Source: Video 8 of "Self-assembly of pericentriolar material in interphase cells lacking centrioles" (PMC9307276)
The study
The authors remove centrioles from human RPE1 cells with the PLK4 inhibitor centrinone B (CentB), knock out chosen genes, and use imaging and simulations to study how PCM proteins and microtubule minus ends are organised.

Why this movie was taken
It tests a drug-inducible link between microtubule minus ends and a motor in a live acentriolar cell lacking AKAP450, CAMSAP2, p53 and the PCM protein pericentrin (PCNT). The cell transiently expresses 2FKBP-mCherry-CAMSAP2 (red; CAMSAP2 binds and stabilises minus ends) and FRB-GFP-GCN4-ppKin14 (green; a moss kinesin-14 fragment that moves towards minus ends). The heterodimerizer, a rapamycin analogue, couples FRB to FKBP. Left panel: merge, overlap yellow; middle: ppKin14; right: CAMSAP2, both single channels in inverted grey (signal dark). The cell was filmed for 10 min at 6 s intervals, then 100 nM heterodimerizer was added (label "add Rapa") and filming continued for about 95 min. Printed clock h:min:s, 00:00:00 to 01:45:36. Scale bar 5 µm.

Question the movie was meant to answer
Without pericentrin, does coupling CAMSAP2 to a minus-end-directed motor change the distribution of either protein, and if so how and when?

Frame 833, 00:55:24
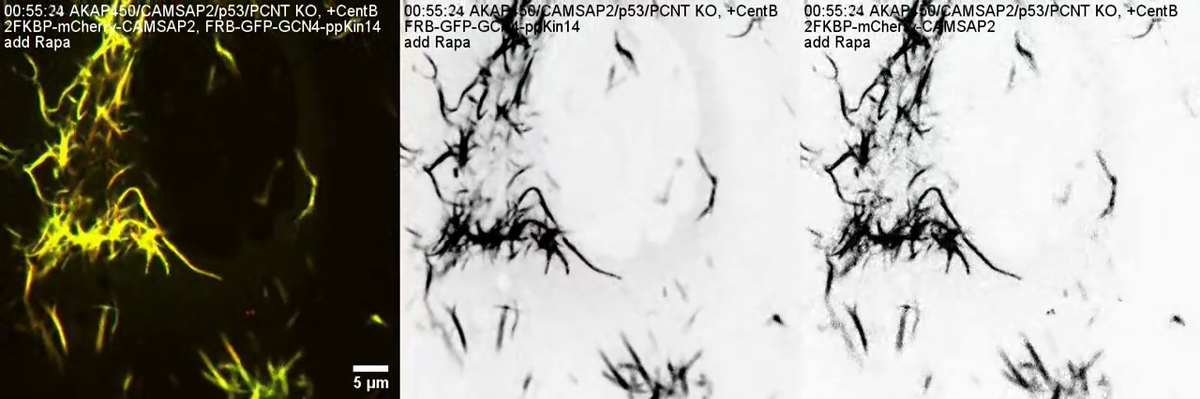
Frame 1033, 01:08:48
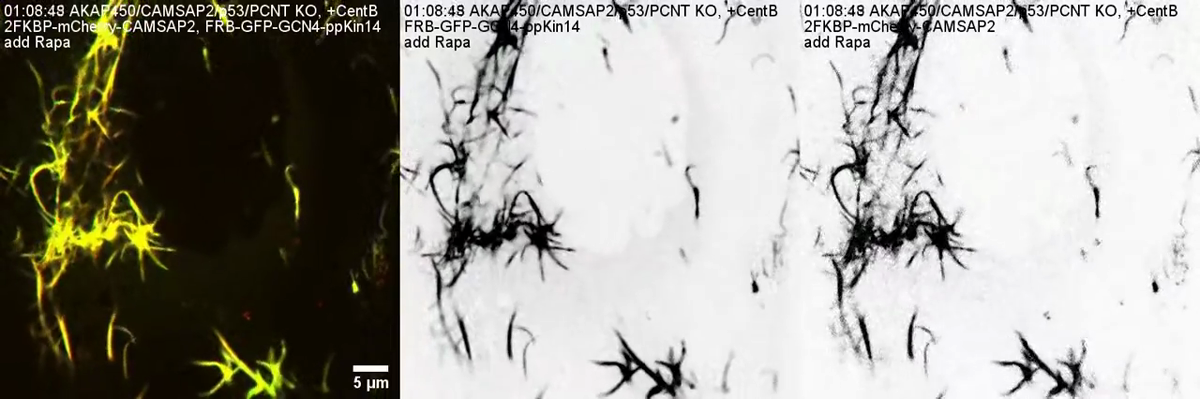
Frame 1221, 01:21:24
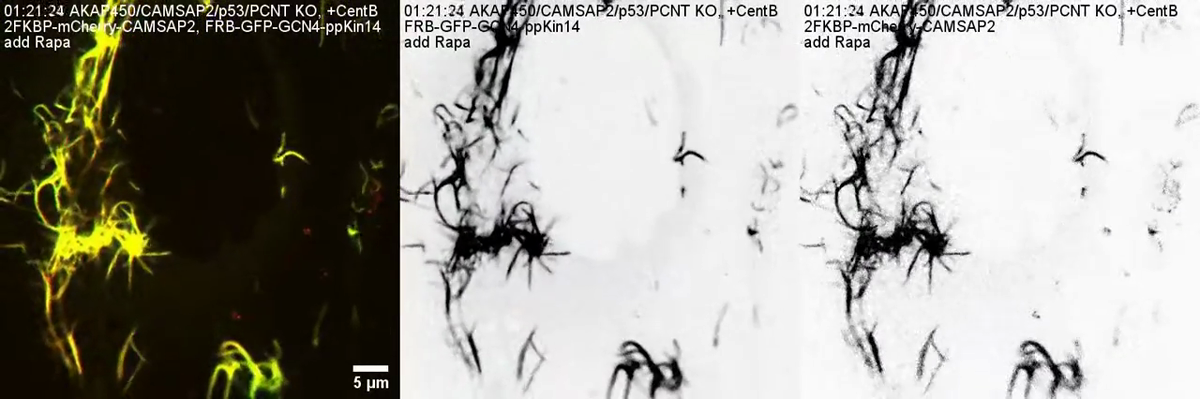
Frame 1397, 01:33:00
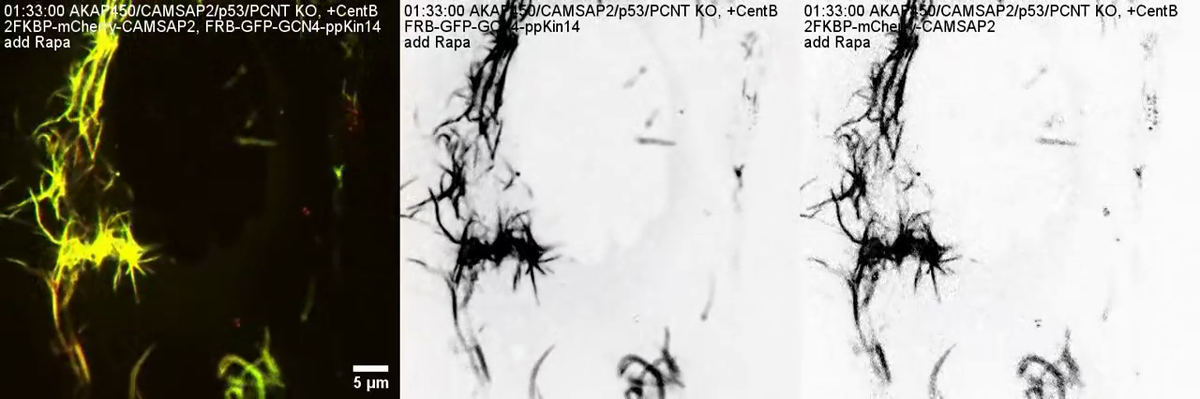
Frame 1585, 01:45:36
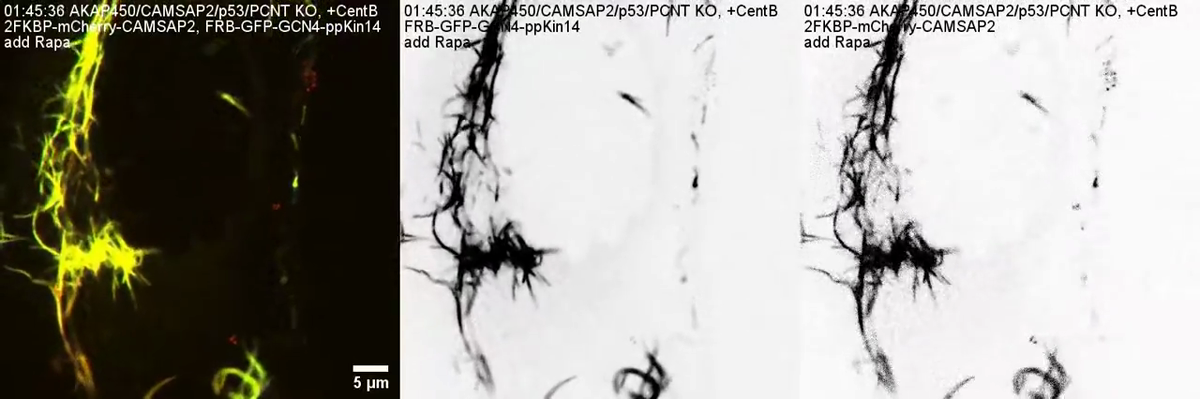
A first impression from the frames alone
The ppKin14-to-CAMSAP2 ratio differs between structures, and behaviour may follow it. The two channels share the same outlines, but the merge does not have one hue. The far star is relatively rich in ppKin14, whereas the tail running down from the outer end of the core and some fine strands above the core stay relatively rich in CAMSAP2 for most of the movie. The motor-poor tail stays extended and fairly straight and is not reeled in, while the motor-rich far star curls. My inference is that local motor loading sets the mechanical outcome. The notes' 'ppKin14 matches CAMSAP2' hides this.

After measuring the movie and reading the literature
Motor loading varies; link to curling not shown
In the one cell filmed, after the drug links a motor to microtubule ends, a star-shaped cluster shows more motor per CAMSAP2 than a straight tail, but the amount of motor on a strand does not clearly tell which strands curl or get pulled in.

The tests that would settle this cannot be run here: raw unsaturated z-stacks, chromatic and flat-field calibration, and a second cell. Everything below is one cell in display units.

The drug couples a minus-end-directed motor to CAMSAP2. The first reader noticed that strands do not carry the two proteins in one proportion, and inferred that motor loading decides whether a structure curls or stays straight.

The first half holds. With registered channels, background subtraction and saturated pixels removed, the far star is 1.17-1.34 and the tail 0.93-0.78, star above tail in 9 of 9 samples from frame 814 and 10 of 10 frames in a separate segmentation. At frames 271 and 364 the order is reversed. Before the drug, CAMSAP2 strands give about 0.1 and red crosstalk is absent. Strands above the core are CAMSAP2-rich only until late. The published figure shows the hues without comment. Focus remains a real rival: the star blurs as it greens, and mCherry profiles are wider than GFP, most in the tail.

The second half is not supported. The star does bend more than the tail (medians 0.172 and 0.085), as the reader saw, but the link fails within structures. Over 305 segments the ratio barely tracks bending (0.08, interval -0.01 to 0.18); within the tail the sign is opposite. The single reeled strand has 0.93-0.95, like two free strands that were not reeled in. One star bundle with a relatively CAMSAP2-rich outer part bends back strongly, but it is only a partial counterexample: as a whole it is richer than the tail, its ratio rises as it bends, and much of it is saturated. A weak effect is not excluded. The tail itself is assembled from several strands.

Why the ratios differ is inferred. Early recruitment is lower in CAMSAP2-dense regions and where pre-drug GFP was high, a pattern gone by frame 1222, while diffuse GFP drops. A limited motor pool shared unevenly, then mixed by merging bundles, fits best. The falling tail and late-rising star fit it less well, and residual background in thick regions was not tested. A tip-to-hub gradient in one star bundle appears as it joins the greener star, so overlap explains it as well as motor walking.

Kinesin-14 unevenness within asters and between bundles is known in vitro (PMC9388136). What is left is a live-cell case with the proposed mechanical meaning unproven. No other movie carries both proteins, so it cannot be repeated here.

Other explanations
1. Depth or axial chromatic focus (about 25%). For: the star blurs as it greens; mCherry is wider than GFP in most profile bins, most in the tail (for example 8.0 against 6.0 px); ratio and sharpness correlate in the star at frame 1579 (-0.44, p 0.013). Against: little relation in the other five frames or across all patches (-0.09 to 0.12); the gradient is the same at three profile widths. Not excluded.
2. Saturation, scaling, crosstalk (about 5%). Box ratios exclude saturation and pre-drug controls are clean. But bundle profiles include it: up to 95% of a bin in the star bundle (frame 1132) and 100% in the upper tail (frame 1033), which pulls values towards 1 and blurs comparisons between strands.
3. Lateral shift or field position (about 5%). Ratios change little with registration, mostly by 0.1 or less. A free strand that drifted towards the star's position stays at 0.86 while the star is 1.24; 1 strand.
4. Motor walking enriches the hub (about 15%, for 1 bundle). A gradient was seen in 1 star bundle, not consistently in the other star arm, the reeled strand or the free strands. Overlap with the greener star fits as well.
5. The tail is straight because it is anchored or under tension: untested, no cortex, adhesion or tubulin signal.
Percentages overlap, since several can act together.

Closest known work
Nearest opened: PMC9388136 (passages). Purified kinesin-14 HSET makes asters with motor limited to the pole-proximal lattice, and two motors sort to different bundles. Same: uneven motor on motor-built structures. Different: in vitro, crosslinking motors, no CAMSAP2 or drug link. Left as new: unequal motor per CAMSAP2 between structures in one live cell, with recruitment lower in CAMSAP2-dense regions.
PMC7063570 (opened, passages): CAMSAP2 anchors kinesin-14 KIFC3 in dendrites; no per-bundle ratio in passages read.
PMC6037785 (abstract; keyword read gave no match): HSET-tubulin clusters drive minus-end asters.
PMC9835929 and PMC11268426 (abstracts only): in vitro motor-microtubule mixtures and kinesin-14 bundles.
No paper in the searches was seen to measure motor per CAMSAP2 across bundles in a cell; the searches were limited.

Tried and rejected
Tip-to-hub motor enrichment as a rule: 1 star bundle only. Sharpness, position, brightness or saturation as sole cause: together 6-18% of variance. Automatic tracking of the tail tip against the core: labels jumped to neighbouring strands and the frame edge, not used, so tail shortening was judged by eye. Fig 7E as a ratio check: three-colour merge with diffuse motor background. Video 4 bending: viewed only.

